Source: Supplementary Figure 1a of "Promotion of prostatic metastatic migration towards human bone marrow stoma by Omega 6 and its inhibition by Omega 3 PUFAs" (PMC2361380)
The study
The authors use the human prostate cancer cell line PC-3, alone or with human bone marrow stroma, to test how omega-6 and omega-3 fatty acids affect the cells, including their lipid content and their invasion through Matrigel.

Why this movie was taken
It is the live-imaging companion to flow cytometry of cells given arachidonic acid, an omega-6 fatty acid. PC-3 cells on quartz-bottomed dishes were serum-starved for 24 h, then kept at 37°C in serum-free medium with 5 µM Nile Red, a fluorescent lipid stain excited at 488 nm (apparently the green signal). Related experiments used 10 µM arachidonic acid without albumin carrier; the file does not say whether this is the treated dish or a control (there is also a 1b). Spinning disc confocal, single panel; z-images were taken every 5 min for 2 h. The printed clock runs from 5.9 to 7207.5 s over 25 frames; the label reads Z = 36.00. No scale bar.

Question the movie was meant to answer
Does the Nile Red signal in PC-3 cells change over two hours, and if so when and where in the cells?

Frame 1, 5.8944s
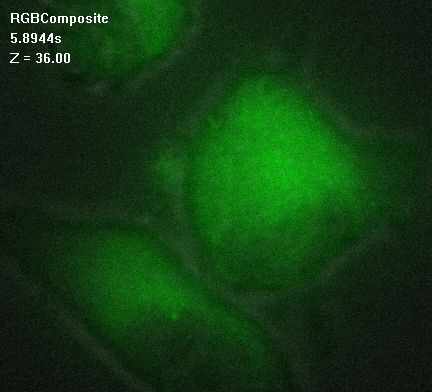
These are PC-3 prostate cancer cells, starved of serum for a day and so cut off from most outside lipid. Nile Red fluoresces strongly only in hydrophobic surroundings, so it reports membranes such as the endoplasmic reticulum (ER) and, most intensely in this kind of channel, neutral lipid stored in droplets. In other cells, incoming arachidonic acid is coupled to CoA and esterified into phospholipids or into triacylglycerol, which collects between the ER leaflets and buds off as droplets. Storage also keeps free fatty acid, which is toxic and feeds eicosanoid synthesis, at a low level. The movie asks whether lipid signal builds up over two hours, and where; whether this dish received arachidonic acid is not stated.

At the start, the cells hold little obvious stored lipid. Three cells carry a mostly diffuse stain, strongest through the body of the central cell, as expected for dye spread among internal membranes, though cell thickness and out-of-focus light also contribute. The lower cell has a dim region beside its stained cytoplasm, probably the nucleus, which contains little lipid. Only a few faint puncta stand out, one near that dim region and others by the central cell's margin; these could be small droplets or other lipid-rich organelles.

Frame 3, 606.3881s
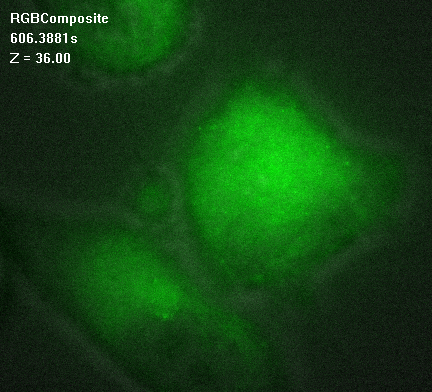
The cells are gaining Nile Red signal within the first ten minutes, mostly in their diffuse internal membranes. The central cell's body brightens by about a quarter above background, more in the first five minutes than in the next five, and the upper and lower cells brighten too. If fatty acid is present, its entry into ER membranes and early esterification could contribute, but dye still partitioning into the cells would give the same diffuse rise in all three cells. In yeast, Nile Red needs 20 to 30 minutes to stabilise (PMC7969498). This change alone therefore does not show new lipid synthesis.

Puncta are a more specific hint of storage. A few more now stand out along the central cell's margins, and the lower cell's signal has become concentrated beside the probable nucleus, where ER and Golgi are often dense. In fly cells given oleic acid, nascent droplets grow within minutes (PMC5035145), so they are plausible here, though stained endosomes or lysosomes remain possible.

The central cell is also letting go of its spread shape: the long, thin process on its free side shortens to a blunt point, probably by actomyosin contraction with loss of adhesion.

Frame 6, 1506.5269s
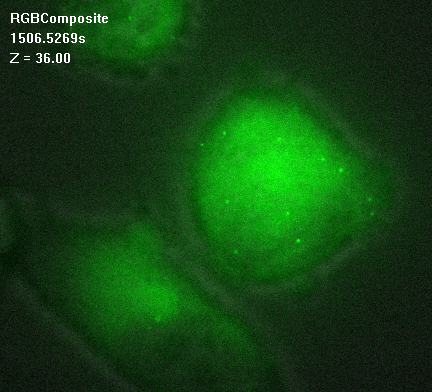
The central cell is now concentrating lipid at discrete sites, the clearest sign so far of droplet storage. Faint puncta seen at ten minutes sharpen by fifteen, and by twenty-five about eleven stand out from the margins to over the cell body, several of them brighter than before. Their summed signal more than doubles from ten minutes, while the diffuse membrane signal rises by only about a tenth, so continued dye entry alone explains this poorly, though a focus shift could still sharpen some puncta.

Most puncta can be followed from fifteen or twenty minutes onward and shift only slightly, as expected if neutral lipid is filling droplets locally at scattered ER sites. In other cells, the enzyme DGAT makes triacylglycerol in the ER, and seipin forms ER foci that let nascent droplets grow (PMC5035145). Long-range endosome traffic fits less well, but stationary lysosomes remain possible.

The response is uneven: the upper cell gains one clear punctum and a fainter one, while the lower cell keeps only a few beside its probable nucleus. The central cell's pointed side and upper edge keep drawing in, probably through cortical contraction. A small stained body beside it has moved onto the lower cell's edge and merged with its outline, perhaps a cell fragment or a retracting protrusion.

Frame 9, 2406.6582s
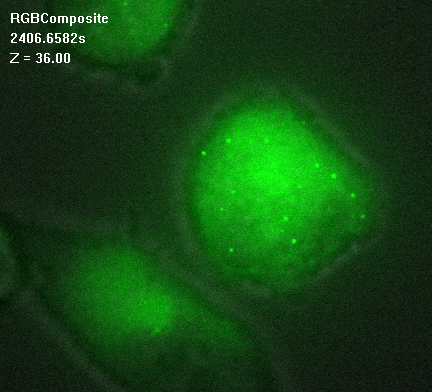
The central cell is adding lipid both to sites it already had and at a few new ones. Almost every punctum from twenty-five minutes can be followed to forty; most grow brighter, many by half or more, and several faint ones appear, bringing the total to about fifteen. Their summed signal nearly doubles, while the cell's diffuse membrane signal rises by only about five percent. This fits neutral lipid flowing from the ER into established droplets, and so many persistent puncta make a passing focus shift less likely. Dye still entering pre-existing droplets, or lysosomal lipid, is not excluded.

The cell also rounds up: its pointed corner and upper edge draw inward, probably by cortical contraction, and nearby puncta move with them while keeping their relative order. They are therefore probably carried by the cytoplasm rather than hauled along microtubules.

The upper cell now shows a few puncta near its margin. The lower cell still has few puncta, yet its total diffuse stain rises by about a fifth, so its membranes are still taking up dye or lipid before it makes many visible stores. The response remains uneven.

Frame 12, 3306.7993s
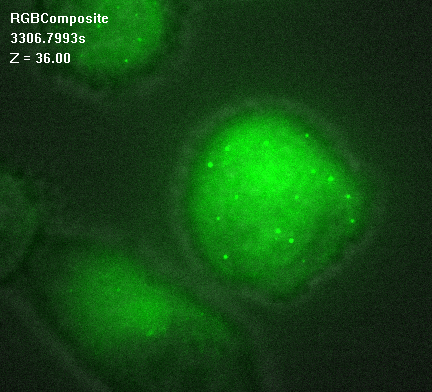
The cells are still building up lipid at discrete sites, now at a slower, steady pace. In the central cell nearly every punctum persists from forty to fifty-five minutes; many look slightly larger or brighter, and faint ones near the upper margin, mid-body and lower side become clearer, leaving about fifteen or sixteen. Their summed signal rises by about a quarter, while the diffuse membrane signal barely changes. This favours filling of established droplets plus a little new nucleation, and no fusion is visible. Dye uptake into pre-existing droplets or lysosomes still cannot be excluded.

The other cells are joining in later and more weakly. The upper cell now shows about five puncta, and the lower cell has gained a few faint ones away from its probable nucleus, so its delay looks like a lag rather than no response.

The central cell keeps rounding, and the upper cell's side nearest it draws in. A neighbouring cell pulls back, then a granular, knobbly part of it enters view and partly withdraws within minutes. This could be actin-driven protrusion or blebbing, or the whole loosely attached cell shifting; it is not evidence of lipid storage.

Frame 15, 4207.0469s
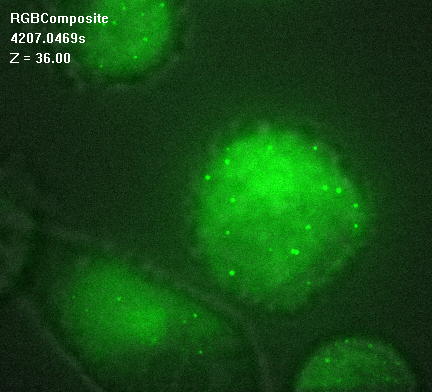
Two lipid bodies in the lower half of the central cell have moved together, narrowing their gap over fifteen minutes until they touch. Both outlines remain visible, so this is apposition, perhaps droplet docking or overlap in depth, not demonstrated fusion. The other puncta largely persist, and faint additions near the upper margin and lower body bring the total to about seventeen. The diffuse membrane signal falls by about 15% while these bodies stay bright, which fits continued retention of neutral lipid in droplets better than rising dye entry, though bleaching or a focus change could also lower the haze.

The upper and lower cells now show about six or seven puncta each, supporting a delayed response.

The central cell's surface changes abruptly between sixty and sixty-five minutes: its smooth margin becomes beaded with small blebs or ruffles, and its edge loses nearly half of its transmitted-light contrast. The lower cell's edge also sharpens then, so a focus step contributes, but that cell keeps its contrast. The central cell may already be losing cortical support or taking on water. A newcomer arrives broad and smooth-edged with many fine puncta, then rounds into a dome within ten minutes, probably by actomyosin contraction and loss of adhesion; its droplet history is unknown.

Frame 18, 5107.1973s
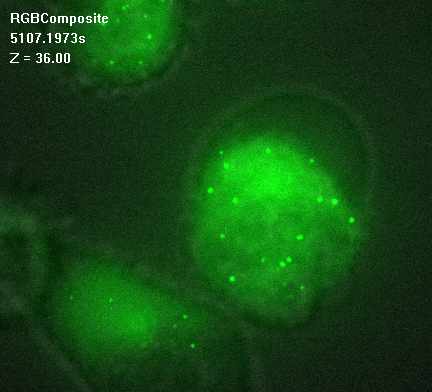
The central cell is throwing out a large clear bulge while it keeps its lipid stores. A smooth, thin outline, seen mainly in transmitted light, lifts off its upper side by eighty minutes and bulges farther by eighty-five, yet the space inside has little Nile Red signal and no visible puncta. Internal membranes and lipid bodies therefore stay behind in the cell body. This resembles a giant bleb, where pressure lifts plasma membrane off the actin cortex and watery cytosol flows in; coming after the beaded surface, it suggests that cortical support is failing. A round nucleolus-like body also becomes visible inside the cell. Stress might contribute, but nothing here identifies a cause.

The two touching lipid bodies separate by seventy-five minutes and later draw closer without merging, so their contact was not fusion. Another mid-body punctum resolves into two by eighty minutes and is an elongated pair at eighty-five. Most puncta persist and faint ones appear below, but one at the side margin disappears, perhaps leaving focus. The central cell's summed punctum signal still rises by about a fifth, all of it before eighty minutes. The upper cell's puncta change little, while the lower cell's grow brighter without clearly becoming more numerous. The newcomer has left view.

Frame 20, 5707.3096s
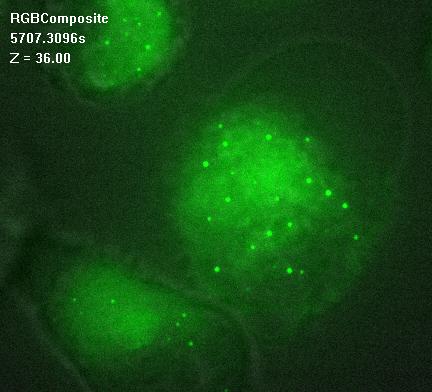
The central cell is ballooning without losing its lipid stores. Its blister now reaches nearly half as far again from the middle of the cell as it did ten minutes ago, and a thin outline also stands clear of the cell's lower side, so the plasma membrane is lifting over much of the surface. The space inside still holds almost no Nile Red signal. The diffuse membrane signal dims and turns patchier, and the lower half, around the nucleolus-like body, fades most. Expansion for at least fifteen minutes, far longer than an ordinary bleb usually lasts, points to failing volume control. Elsewhere, cell and nuclear swelling with membrane blebbing mark oncosis, a swelling form of cell death (PMC11322923), and this is probably its onset, though no permeability marker tests it.

Lipid bodies persist, and those in the lower half fan apart, probably carried by the deforming cytoplasm. The once-touching pair is now widely separated, and the mid-body doublet has become two clearly separate puncta, so these were probably neighbouring bodies rather than one dividing. A punctum emerges at the side margin, perhaps returning to focus. About twenty are now visible; they stand out more strongly partly because the surrounding haze is fading. The upper and lower cells also show more, or brighter, puncta.

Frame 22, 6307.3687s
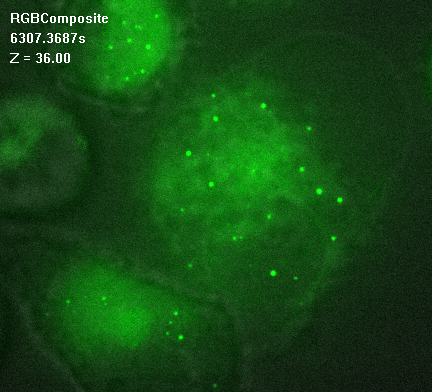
The central cell is swelling and loosening its interior while its large blister has nearly stopped growing. Its lipid bodies move apart on almost all sides, with the gaps between the lasting ones up by about 15%, and keep their relative positions, so swelling or flattening of the whole body is probably carrying them. The diffuse membrane signal fades and becomes patchy, as if ER and other membranes were diluted. A smooth, round, weakly stained zone with a bright rim, probably the nucleus, now shows through the lower half. The upper and lower cells stay bright, which argues against general bleaching. This pattern fits oncosis better than a healthy bleb, although membrane rupture is not shown.

Storage there is no longer growing. Most lipid bodies persist, but one mid-body punctum vanishes within five minutes and a bright lower one by ten, while another dims. Loss from the focal plane is likelier than such rapid lipolysis. The other cells still gain: the upper cell rises to about ten puncta, and the lower cell's puncta brighten by about a third, suggesting late accumulation, though focus could contribute.

A rounded neighbour enters, its stained membranes pushed beside a clear zone, and the upper cell puts out a thin-walled lobe at a hundred minutes, so blistering is probably not unique to the central cell.

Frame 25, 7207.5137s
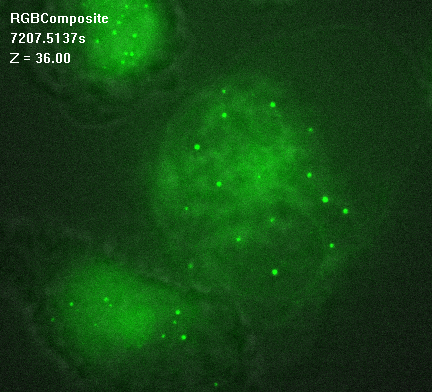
The central cell ends the two hours still holding its lipid bodies, but it has stopped visibly adding to them. Most persist; a few weak ones disappear, leaving about sixteen or seventeen, a loss as easily explained by focus as by lipolysis. From 105 to 115 minutes the set turns clockwise by about five degrees and shifts slightly toward the blister side, then drifts a little back, keeping its relative order. The body thus appears to turn and carry its droplets, rather than continuing to spread. Its membranes look more streaked, while the blister persists, very faint, and its outline still creeps outward. The cell never recovers its shape or contrast, as expected of a dying cell, but death is not tested here.

The upper cell's stained interior draws back as a thin outline extends outward, widening a low-lipid rim, probably another blister. Its puncta are nearly steady, but the lower cell, which has not blistered, continues to gain: its puncta brighten by about a third. The rounded neighbour leaves within five minutes, suggesting weak attachment.

Overall, lipid-rich puncta accumulated first in the central cell, which levelled off after about 95 minutes as it swelled, and later in its neighbours. This supports droplet storage, but without a control or droplet marker it cannot establish arachidonic acid as the cause.

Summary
Cells store surplus fatty acid by esterifying it into neutral lipid, which in other cells gathers in the ER and buds into droplets. Nile Red reports both internal membranes and such lipid stores. These serum-starved PC-3 cells began with mostly diffuse membrane stain and few puncta. In the central cell the diffuse signal rose by about 45% over 45 minutes, half of it in the first ten, perhaps through dye entry; the lower cell's also climbed for over an hour. By 25 minutes the central cell held about eleven clear puncta. Most persisted, many doubled in brightness and new ones appeared, reaching about seventeen by 70 minutes. The upper and lower cells followed later and more weakly. Local filling of droplets at scattered ER sites is the likeliest process.

The central cell meanwhile withdrew its side process and rounded. Its surface turned beaded at about 65 minutes, and from 80 minutes it raised a large blister almost free of Nile Red. Its body then swelled, its membrane signal became patchy and its nucleus showed through. Its lipid bodies spread apart with the deforming cytoplasm, peaked near twenty at 95 minutes and numbered about sixteen or seventeen at two hours.

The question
Yes: Nile Red signal changes in two ways. An early diffuse rise slows within the first hour and later reverses in the central cell, while cytoplasmic puncta appear and brighten. Comparing 5.9 s with 1506.5 s shows their appearance in the central cell, first at its margins and then over its body; 4207.0 s shows more and brighter puncta, now also in its neighbours. The 5707.3 and 7207.5 s frames show a plateau in the central cell while its diffuse signal falls, with the lower cell still gaining and the upper cell gaining until about 105 minutes. A later paper says that earlier Nile Red work showed lipid moving from the membrane toward the nucleus (PMC2816655). Here individual puncta keep their places rather than travel inward.

The movie answers when and where only partly. Puncta are probably lipid droplets, but lysosomes, continuing dye uptake and focus changes, including a step near 65 minutes, remain possible. Few cells, unstated treatment and no control prevent attributing the change to arachidonic acid.

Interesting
First, the central cell's blister enlarges rapidly for about 20 minutes and persists, its nucleus shows through, and the upper cell forms a similar low-lipid rim. This looks like oncosis, whose marks elsewhere are cell and nuclear swelling with blebbing (PMC11322923). Albumin-free fatty acid, starvation or light damage could cause it; a water-soluble arachidonic acid formulation kills cancer cells by ferroptosis, and droplets protect them (PMC11118058). The swelling is clear; death and its cause are unproven. Propidium iodide, a ferroptosis inhibitor, added albumin and unilluminated dishes would help.

Second, two lipid bodies touch near 70 minutes, then separate, and most puncta keep their order as the cell deforms. Droplets may grow at fixed ER sites rather than by fusion; seipin foci in the ER support such growth in other cells (PMC5035145). I am moderately confident. Rapid 3D imaging with perilipin and seipin markers, with and without DGAT inhibitors, would test this.

Third, the central cell accumulates puncta before its neighbours and is the first of the three to blister. Uptake, esterification capacity or cell-cycle stage could differ, and heavier lipid loading might link the two events, but so could chance or focal depth, so confidence is low. Labelled fatty acid with a cell-cycle reporter, followed through full cell volumes, would separate these.

